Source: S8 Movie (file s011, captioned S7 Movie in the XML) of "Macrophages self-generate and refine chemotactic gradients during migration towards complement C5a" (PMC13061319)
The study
The authors film macrophages in Insall chambers, where two wells are joined by a narrow bridge, and ask how the cells steer towards the complement peptide C5a.

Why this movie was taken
It is part of the work on which C5a receptor is involved. Mouse bone marrow-derived macrophages (by the methods, given LPS a day earlier) are seen by phase contrast with a 10x objective; there is no fluorescent marker. Two panels: left, an imposed 0-10 nM C5a gradient; right, the same gradient with 10 µM PMX-53, a C5aR1 antagonist, everywhere. The grey band across each panel is the bridge. By the caption, the top well was loaded with cells without C5a and the bottom well with 10 nM C5a. One frame every 10 min, clock in h:min, 00:00 to 14:40. No scale bar.

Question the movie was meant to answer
How do macrophages move and distribute on the bridge with and without the C5aR1 antagonist?

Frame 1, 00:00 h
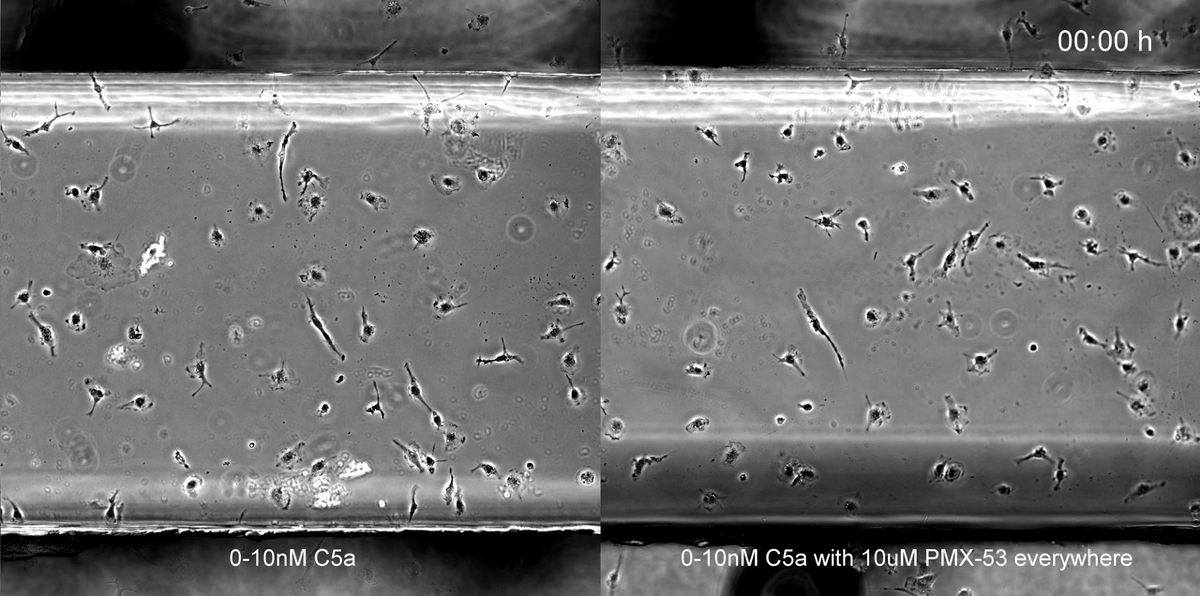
The system is a population of mouse bone marrow-derived macrophages crawling beneath a narrow bridge, with C5a diffusing in from the bottom well to form a gradient that rises from the top well toward it. C5a is a complement fragment that marks infection or damage. In macrophages and other leukocytes, its receptor C5aR1 is known to signal mainly through Gi proteins. More receptors are occupied on the up-gradient side, which biases Rac and Arp2/3-driven actin assembly there, so protrusions win on that side while myosin retracts the rear. PMX-53 blocks C5aR1, so the right panel asks whether steering needs this receptor or whether another, such as C5aR2, can suffice. It also tests whether blocked cells stop moving or only lose direction.

At the start, macrophages are scattered across the bridge in both panels, with no obvious build-up toward the C5a well, so the two populations begin broadly alike. Their shapes are mixed: rounded cells, star-shaped cells with several competing protrusions, and a few long spindles, including the large one in the antagonist close-up. Most are therefore attached and many are already polarised, but their axes share no clear direction. An elongated cell in a single frame does not show which end leads, so neither motility nor chemotaxis can be judged yet.

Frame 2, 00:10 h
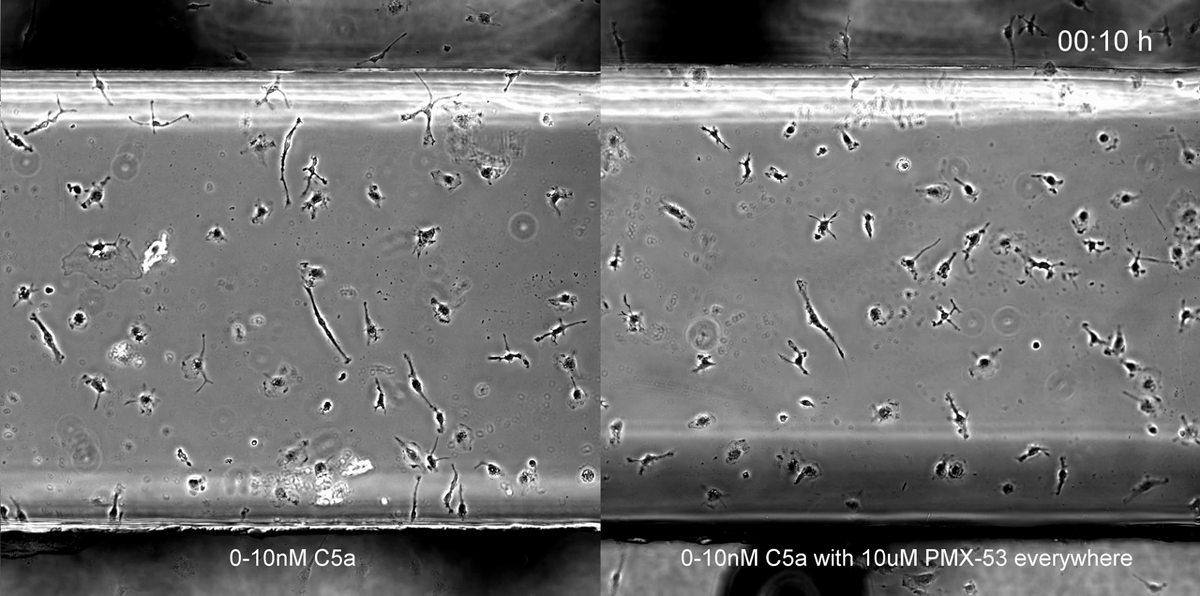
Macrophages in both panels are rebuilding their protrusions faster than they move their cell bodies. Over these ten minutes, most bodies barely shift and neither population has visibly redistributed. Without antagonist, a spindle left of mid-bridge pushes its lower tip toward the C5a well while its upper end stays almost in place, so it lengthens. Another near the upper edge extends slightly at both ends, and the broadly spread cell widens its thin lamella sideways, probably by Arp2/3-driven actin assembly at its margin. Front extension is running ahead of rear retraction, which needs myosin contraction and adhesion release.

Cells in PMX-53 also reshape their arms, so C5aR1 blockade does not abolish protrusion; adhesion and the LPS-primed state may sustain this basal activity. One down-bridge extension is not chemotaxis, since other cells extend elsewhere. The C5a gradient is probably still forming, so a weak directional bias this early is expected.

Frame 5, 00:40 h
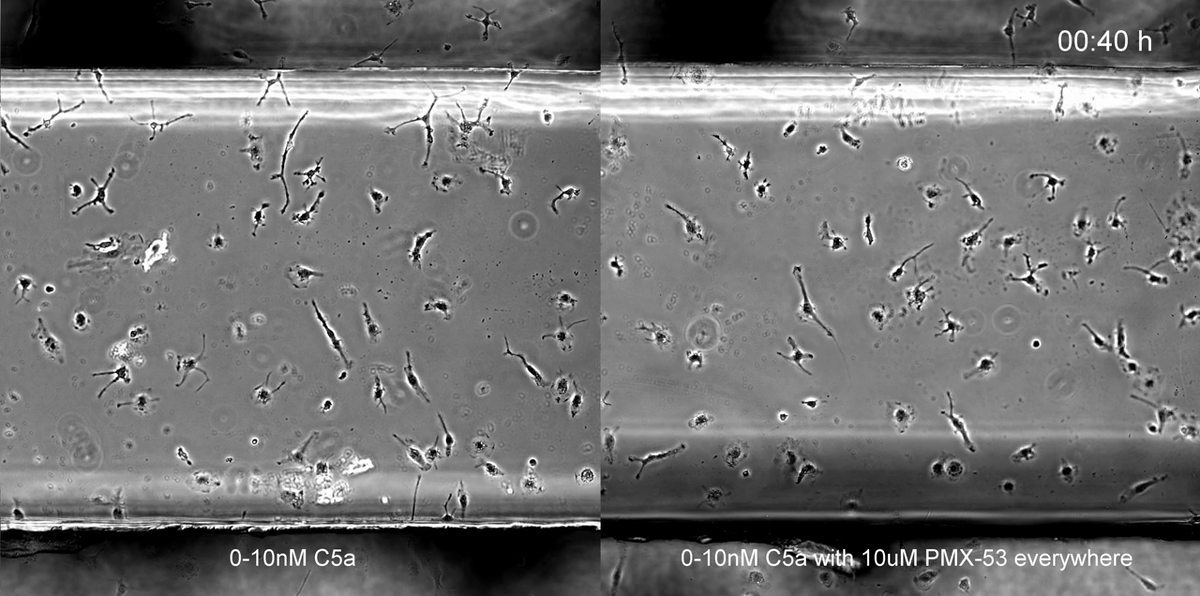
The macrophages are starting to complete the crawling cycle, with rear retraction now catching up with front extension. Without antagonist, the mid-bridge spindle that had lengthened pulls in its upper end and shifts bodily toward the C5a well. To its right, a formerly compact, branched cell elongates and moves its body the same way, leaving a thin tail behind. The broadly spread cell loses its wide lamella and narrows, so that extension was reversible. Probably actin assembly there waned while myosin contraction and adhesion release drew the margin in.

PMX-53 cells also translocate, so C5aR1 blockade spares motility here. The large spindle creeps away from C5a: its upper end advances and its body follows, while the lower end withdraws along a fine retraction fibre that marks it as the rear. Others nearby extend or move down-gradient or toward C5a. Neither population has visibly redistributed; two well-oriented cells in the untreated panel hint at steering but cannot exclude chance.

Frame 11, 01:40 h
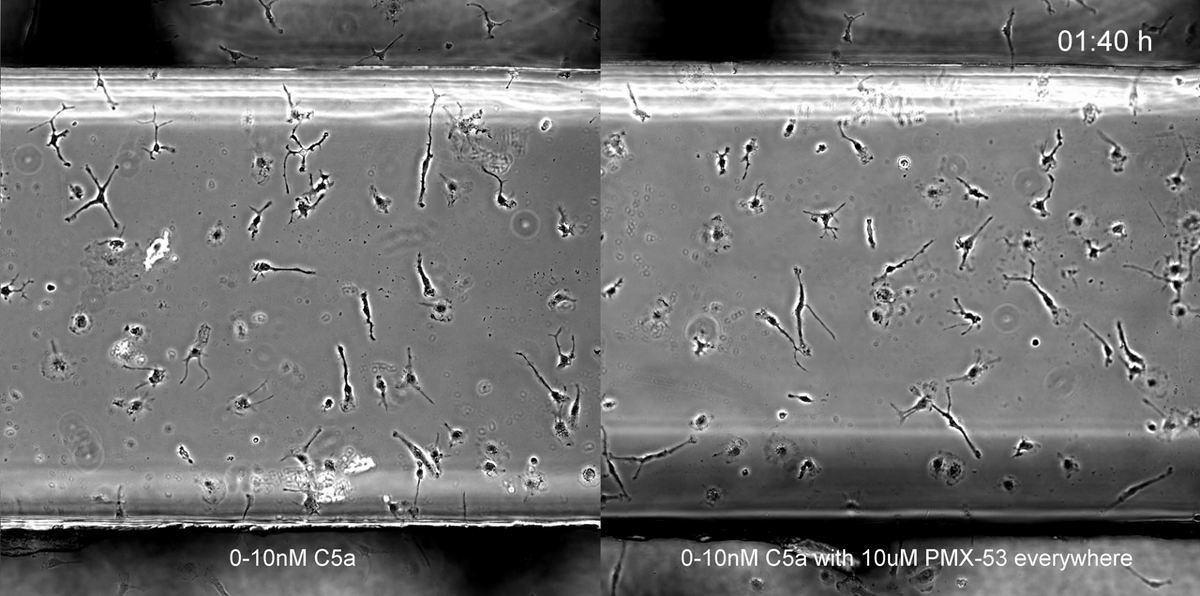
Several macrophages without antagonist have turned polarity into sustained travel toward C5a. The mid-bridge spindle keeps advancing that way, and a cell to its upper right lengthens and follows. Near the upper edge, a branched cell commits to one arm facing the C5a well and moves its body into it, leaving the others as trailing fibres. This fits a winning front that probably suppresses its rivals through membrane tension or competition for actin regulators.

Commitment is not universal. A four-armed cell lengthens its opposing arms but stays put, its tractions apparently balanced, while another crawls across the gradient behind a stretched tail.

In PMX-53, the large spindle stalls and thickens a second arm toward C5a, so its earlier down-gradient movement was not persistent. Its neighbour shifts away from C5a, yet a star-shaped cell polarises and moves toward it. C5a-ward movement thus occurs in both panels, and neither population has clearly redistributed; individual paths cannot yet separate steering from chance.

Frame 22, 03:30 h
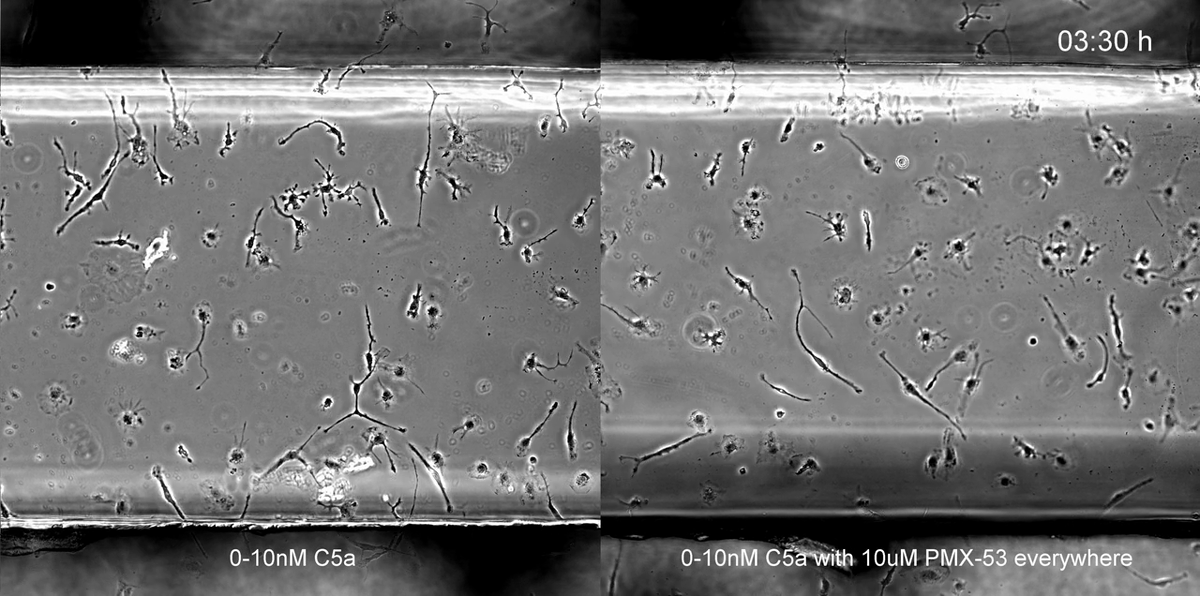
Without antagonist, the clearest directional behaviour is now near the cell well. Several macrophages crawl in from that edge and advance toward C5a with broad, ruffled fronts and thin trailing tails, and a ruffled cell already on the bridge travels the same way. Asymmetric C5aR1 signalling could stabilise such fronts, but spreading out from the loaded well would also bring cells inward.

The four-armed cell breaks its stalemate by retracting two opposing arms within about an hour. It stays a long, oblique spindle with little net travel, so selecting an axis is not the same as migrating. Nearer C5a, the leading mid-bridge spindle splits its front into two rival arms and stalls; its follower stretches toward it. Another macrophage moves away from C5a behind a broad lamella.

In PMX-53, the large spindle extends down-bridge and shifts its body toward C5a, reversing its earlier course. A cell near the top edge also moves inward, while others shift in mixed directions. Inward travel therefore survives blockade, and a population difference is not yet established.

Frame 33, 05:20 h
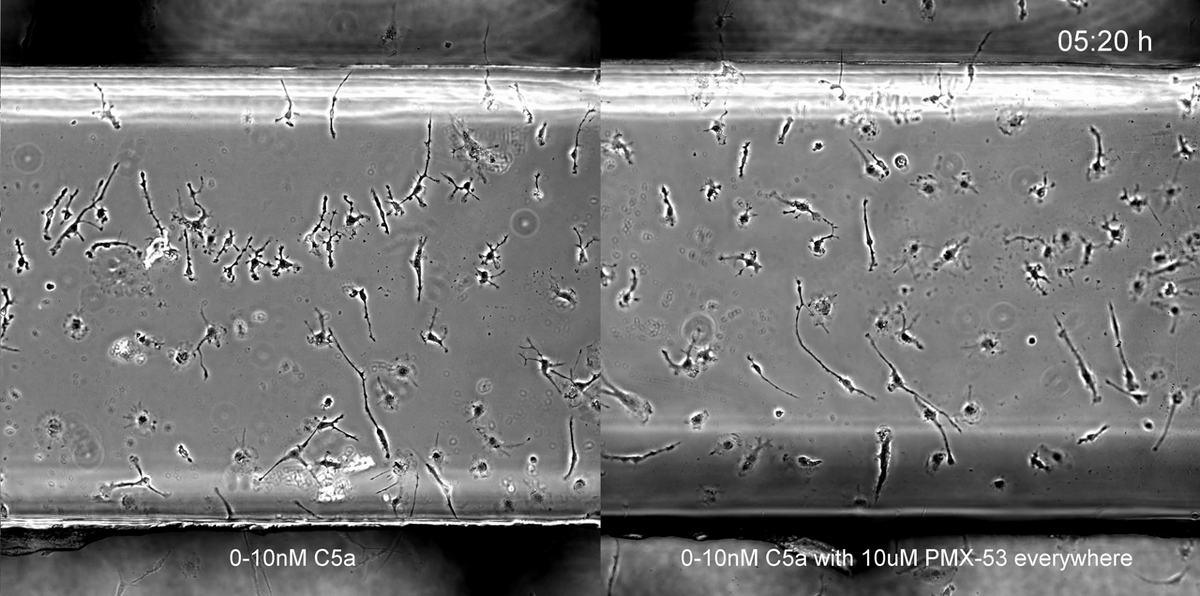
Without antagonist, macrophages near the cell well now gather into a migrating band. Branched cells that were scattered at different depths align across much of the bridge and advance toward C5a, leaving the zone behind them sparsely populated. Simple spreading from the loaded well would not readily empty that zone, so this favours directional steering. The band may sharpen its own cue: if cells remove C5a by receptor uptake or proteolysis, the local gradient steepens and laggards get a stronger signal. Cells already ahead of it move less coherently, consistent with local guidance, though contact between neighbours could also contribute.

Ahead of the band, the stalled leader retracts one fork arm and resumes travel toward C5a as a single spindle, while its follower reverses and withdraws.

PMX-53-treated cells still elongate and crawl, some toward C5a, but stay scattered with no comparable band. A population difference is now visible, supporting a C5aR1 role in coordinated steering rather than basal motility.

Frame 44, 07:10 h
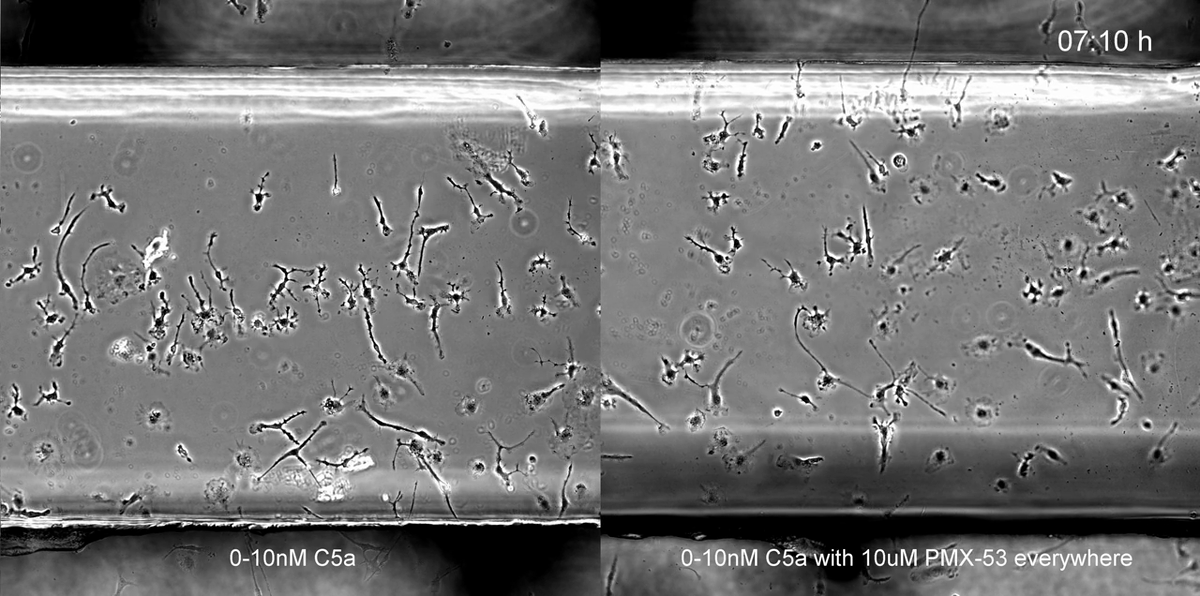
The macrophage band keeps advancing toward C5a as a group, its centre closing into an almost unbroken row by about 06:30. By 07:10 it has loosened in depth, with compact, branched cells mixed among long-tailed ones. Macrophages entering behind it respond unevenly. Two branched cells follow at least as fast as the band, so one of them narrows the gap, while a spindle advances until about 06:20 and then slows behind a thin tail. Cells in the band may consume C5a and sharpen their own cue, but in Dictyostelium, cells left behind a self-made wave lose direction (PMC4794234). Sustained followers here suggest that C5a behind the band is not fully depleted, perhaps because the well keeps supplying it; C5a is not imaged, so this remains inference.

Steering tolerates individual errors. On the right flank, a branched macrophage resolves its arched side arms into a descending front, while the spindle beside it reverses, widening its upper end as it moves away from C5a. Nearer the C5a well, elongated cells cross at mixed angles, perhaps because higher receptor occupancy weakens directional contrast.

With PMX-53, cells still remodel and crawl; one spindle forks, then turns across the gradient. The population remains scattered, strengthening the case that C5aR1 supports collective advance.

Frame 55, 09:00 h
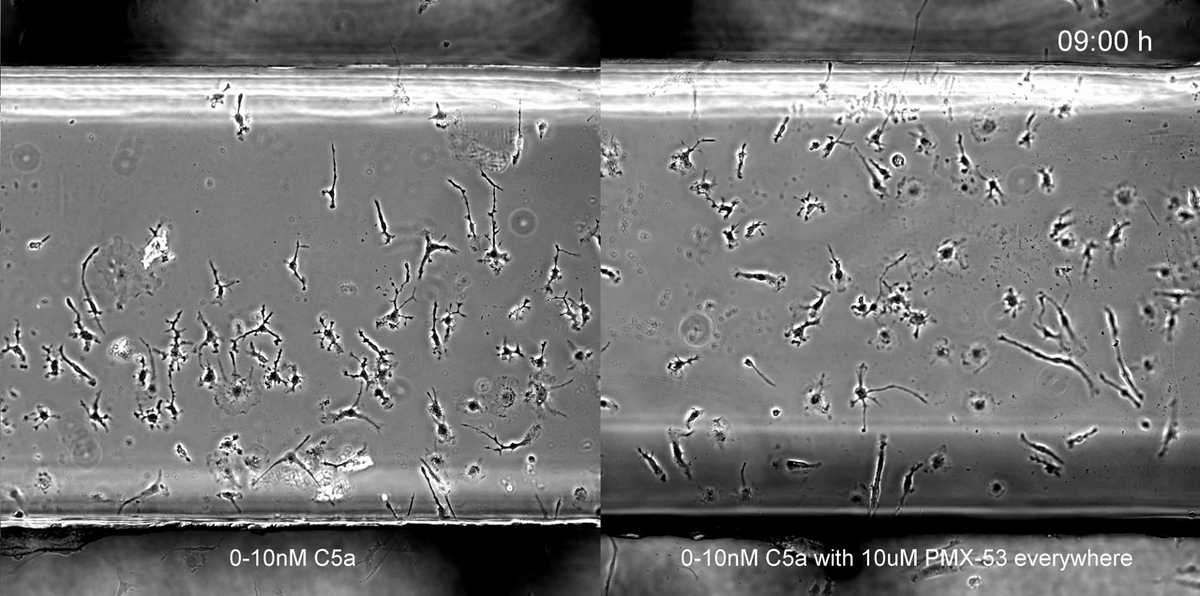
The macrophage band keeps moving toward C5a and deepens as cells in it advance at different rates. Neighbours touch without locking together: near the centre, branched cells briefly close into a ring around 07:50-08:00, then open out and continue downward, so contact does not replace individual steering.

Behind the band, one spindle repeatedly shortens and lengthens with no net advance, and a second spindle beside it also gains little ground. Yet the branched follower near them keeps descending at nearly the band's pace, and a latecomer farther right breaks forward after 08:20 behind a broad front, drawing out a long tail. Usable guidance therefore persists or recovers there, or these cells are simply persistent; neighbours in the same zone behave so differently that a depleted cue cannot be the whole explanation.

Ahead of the band, some macrophages flatten into broad discs, perhaps because actin assembly spreads around the margin when receptor occupancy becomes more uniform.

With PMX-53, cells still remodel and some elongate close to the C5a well, but others keep occupying the cell-well side. Motility disperses them without forming a band.

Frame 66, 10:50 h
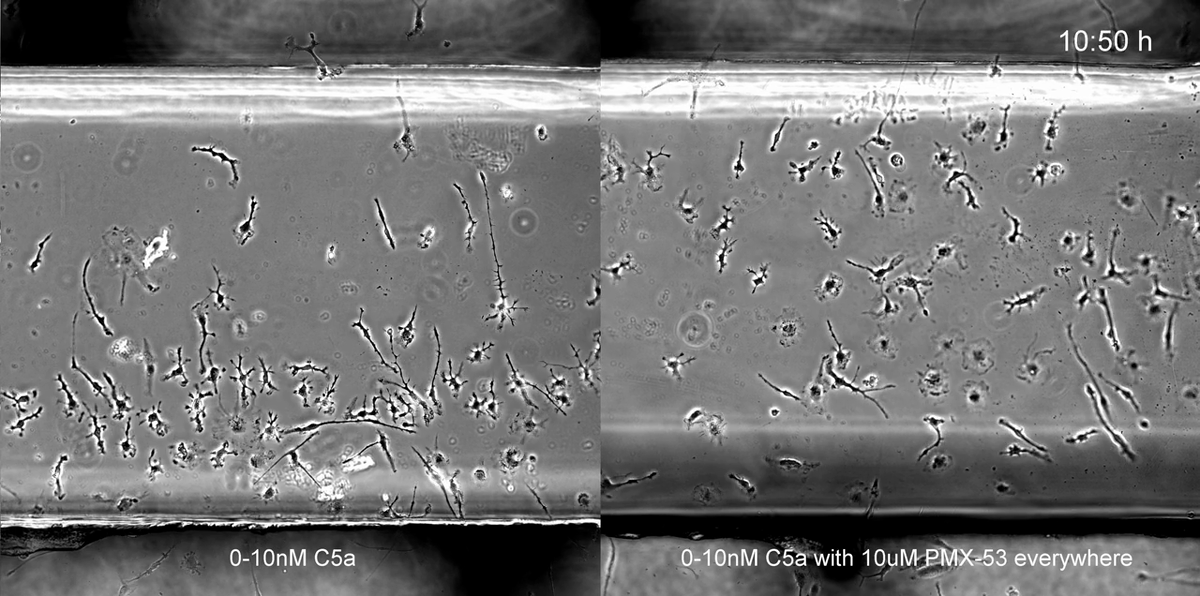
The macrophage band is now packing into the C5a-ward part of the bridge, leaving the zone behind it occupied only by stragglers. Its leading edge advances less than its rear closes up, and it reaches the slower cells ahead, including flattened ones on the right. A forked macrophage there stretches across the gradient while band cells crowd behind it; crowding, or weaker directional contrast at high receptor occupancy, may be slowing the front.

Guidance still works behind the band: a three-armed straggler retracts its side arms by 09:40, then travels as a spindle to the band's rear. The long-tailed latecomer advances until about 09:40, then slows as its front splays into radiating protrusions while its tail stays anchored, probably from incomplete adhesion release. The non-advancing spindle withdraws its tail and rounds up by 10:50, so its failure may partly reflect poor adhesion or health, not just a depleted cue.

PMX-53-treated cells keep remodelling but remain spread across the bridge without comparable accumulation.

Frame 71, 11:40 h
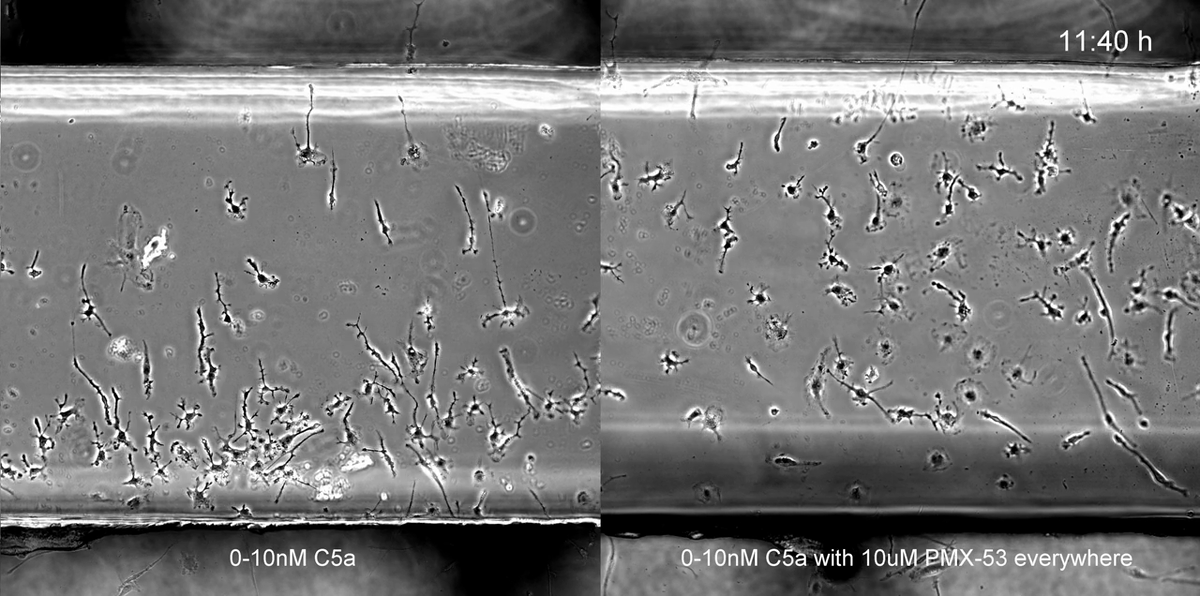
The macrophage band keeps compacting against the C5a side, most densely near the bridge centre, where cells now pile up around the forked macrophage. That cell withdraws the far end of its cross-gradient arm by about 11:10, then tilts and shortens, so crowding does not lock its axis. C5a may be more uniform or receptors closer to saturation there, but jamming could also explain the tangle.

Behind the band, guidance still looks usable. Two stragglers advance toward C5a, and a newcomer crosses the cell-well edge between 11:10 and 11:40 with a broad front and long tail. Two compact cells diverge: one briefly elongates and moves toward C5a, the other becomes a spindle heading away. Rounding can therefore be reversible, which weakens my earlier suggestion of poor health. The long-tailed latecomer gathers its front, then splays it sideways with little net advance.

With PMX-53, the large spindle creeps toward C5a while others remodel in mixed directions. The population stays dispersed, again separating motility from C5aR1-dependent accumulation.

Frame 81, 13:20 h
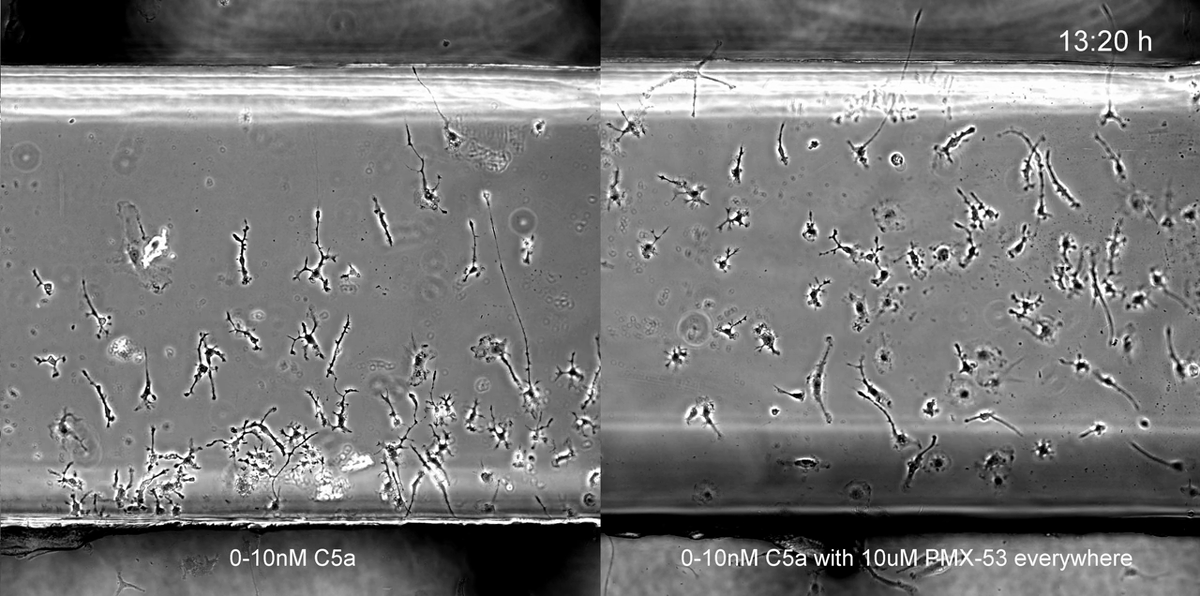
The macrophage band is now breaking into clusters against the C5a side. On the left flank, cells move on to the edge of the C5a well and pile up there, so the slowing I noted is local rather than a general arrest by receptor saturation. Near the centre, cells bend around a patch that turns granular from about 12:30; they may be crowding around dying cells or clearing debris, but phase contrast cannot tell.

One oblique spindle leaves the band away from C5a by 12:30, then shortens, forks and lengthens again, so local direction can fail. Behind it, guidance or persistence remains: two stragglers and the newcomer advance, and the long-tailed latecomer reaches the band while its tail stays anchored. A spindle between these travellers barely moves, suggesting a difference in that cell, not simply an absent cue.

With PMX-53, the population is no longer purely dispersed. From about 12:30 branched cells on the cell-well side draw into a loose row, which by 13:20 spans the centre and right of the bridge about a third of the way down and is moving toward C5a. It is far sparser and hours later than the untreated band, and many cells elsewhere stay scattered. Directional movement is therefore recovering or was never fully blocked: residual C5aR1 signalling, loss of antagonist, another receptor or simple inward spreading could explain it.

